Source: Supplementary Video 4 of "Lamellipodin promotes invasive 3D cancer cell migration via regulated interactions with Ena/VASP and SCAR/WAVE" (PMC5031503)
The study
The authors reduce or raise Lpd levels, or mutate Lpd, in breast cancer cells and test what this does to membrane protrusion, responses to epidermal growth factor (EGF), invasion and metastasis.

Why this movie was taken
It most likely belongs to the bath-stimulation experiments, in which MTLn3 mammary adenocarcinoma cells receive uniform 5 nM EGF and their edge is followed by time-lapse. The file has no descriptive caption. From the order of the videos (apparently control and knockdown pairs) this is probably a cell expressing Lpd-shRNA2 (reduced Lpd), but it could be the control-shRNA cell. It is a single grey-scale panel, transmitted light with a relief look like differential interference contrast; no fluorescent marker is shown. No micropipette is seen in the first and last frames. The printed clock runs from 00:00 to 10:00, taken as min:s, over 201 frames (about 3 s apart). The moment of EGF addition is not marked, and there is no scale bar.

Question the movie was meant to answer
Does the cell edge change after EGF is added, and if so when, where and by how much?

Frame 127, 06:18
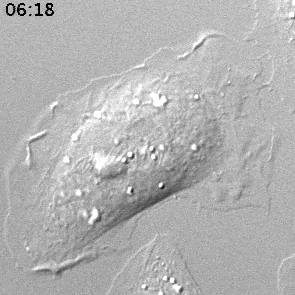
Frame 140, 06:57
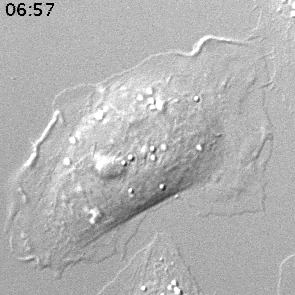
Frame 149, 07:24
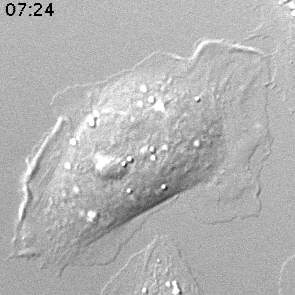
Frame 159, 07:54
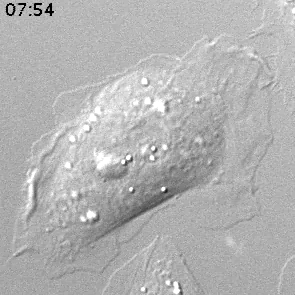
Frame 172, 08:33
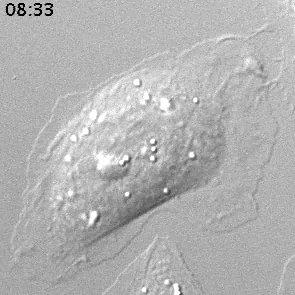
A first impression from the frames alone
A fresh lamellipodium emerges outside a ruffle that is still standing. A thin loop appears outside the tall left ridge by about 07:12, widens into a scalloped sheet by 07:54 and merges into a smooth advancing margin by 08:33, while the old fold moves inward. Protrusion therefore restarts before the failed structure is resorbed, so the two coexist in one stretch of rim. The geometry suggests that assembly continues, or restarts, at the attached base of the lifted sheet. Alternatively, an edge of the original sheet never lifted and only became visible. If Lpd is reduced here, this shows a way to recover without a long pause.

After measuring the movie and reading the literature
A new cell edge outside a standing ruffle
In one breast cancer cell with reduced Lamellipodin, a thin edge appears outside a folded-up ruffle that is still standing and sliding inward; a brief, fainter case in the one control cell suggests ordinary ruffle cycling.

What the claim most needs, z-resolved or actin-labelled imaging and more cells, is not available here. The strong form, that protrusion restarts vigorously while the failed sheet still stands, is not borne out: on 0 of 5 measured lines does the new edge advance promptly at emergence.

After EGF this cell spreads a flat sheet. On the left the sheet stops and its margin becomes a bright relief ridge that travels toward the cell body. A small loop is visible outside the ridge from about frame 143 and spreads along it over the next ten frames. Its line stands 17-29 grey levels above a background varying by about 1-3.5 and is separate by frames 148-149. Drift is too small to create it. Edge and ridge coexist on 4 of 5 lines across the rim.

The motion is less dramatic than first read. On two upper lines the ridge retreats at 1.75 and 2.07 um/min while the new edge creeps at 0.28 and 0.11 (scale inferred from Fig. 3e). The gap widens because the fold leaves. One of these edges hardly moves to the end. On two lower lines the fringe first goes inward, and advance comes only as the ridge fades or later. At the upper-left tip strong advance waits until after frame 184. Outward unfolding is unlikely, because the ridge keeps moving inward. A ventral edge uncovered by the fold is at least as likely as new assembly in the first half minute, because the ridge hides that place beforehand.

The pattern recurs on the right rim of the same cell. The one control cell shows a single faint case at frames 22-26, near the likely EGF addition; its edge moves out mainly after the ruffle remnant has gone. The micropipette movies showed none at coarse sampling.

Fig. 3e identifies this cell as Lpd-shRNA2, and its 420 s panel already shows the ridge with the cell outline outside it. The passages read do not discuss it. The nearest opened paper models a new lamellipodium forming right after the previous one collapses; a review describes ruffles folding back and cycling.

I conclude: the coexistence is real in one knockdown cell and most simply ordinary ruffle cycling. Assembly at the base is possible but unshown, and nothing here links it to reduced Lpd.

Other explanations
1. Ventral edge uncovered by the retreating fold (about 45%, inside the ruffle-cycling reading). For: the line on A and B appears where the ridge has just been and stays nearly still; the ridge tail hides that place beforehand. Against: lateral spread, scallops and later advance on A, C, D, F need edge movement at some point.
2. Ruffle unfolding outward, about 7%: the ridge keeps moving inward as the line appears, but partial lowering of the fold is not excluded.
3. Retraction fibres or trailing flap, about 8% as the whole account: fits spikes at frames 140-149 and the inward fringe on C and D; does not fit the continuous contour at frames 152-163.
4. Focus, halo or registration artefact, under 5%: contrast is many background SD and the line moves independently.
5. A recovery route specific to reduced Lpd, about 4%: one knockdown and one control cell, and the control shows a similar event.

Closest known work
Nearest opened: PMC3914813 (passages), a model fitted to epithelial-cell data of Burnette et al. in which "a new lamellipodium forms right after the collapse of the previous one". Same: prompt restart after collapse. Differs: a model with retracted actin arcs, not a standing DIC ruffle; no Lpd or EGF.
PMC11507850 (passages): review; linear ruffles fold backward, move centripetally and cycle persistently. Differs: passages read do not state a coexisting outer edge.
PMC4029798 (passages): Rac1-driven extension followed by peripheral ruffling in PC-3 cells; no coexistence measured.
PMC8266394, PMC6635457 (passages): general ruffling and edge-cycle context.
PMC2946563 (abstract only): Lpd in dorsal ruffling, a different structure.
Left as new: only the measured detail in one knockdown cell that the outer edge is nearly still or inward-moving at first while the fold retreats. That ruffles move back as the edge re-forms is textbook by recall, not checked in an opened primary paper.

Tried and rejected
Tracking of the C fringe at frames 152-159 gave a spurious outward rate with a large residual (1.7 px, mixed with other peaks); the peak list in a check was used. The hidden-edge test before frame 147 is inconclusive because the ridge tail covers the place. In the control the new edge at y 190 stays at 236 px over frames 24-26, while the ridge remnant is visible, and advances afterwards; this too speaks against clear protrusion beside a standing ruffle. Top-rim kymographs were clipped. Frequencies were not compared: one cell each. Videos 1 and 2 were not opened.

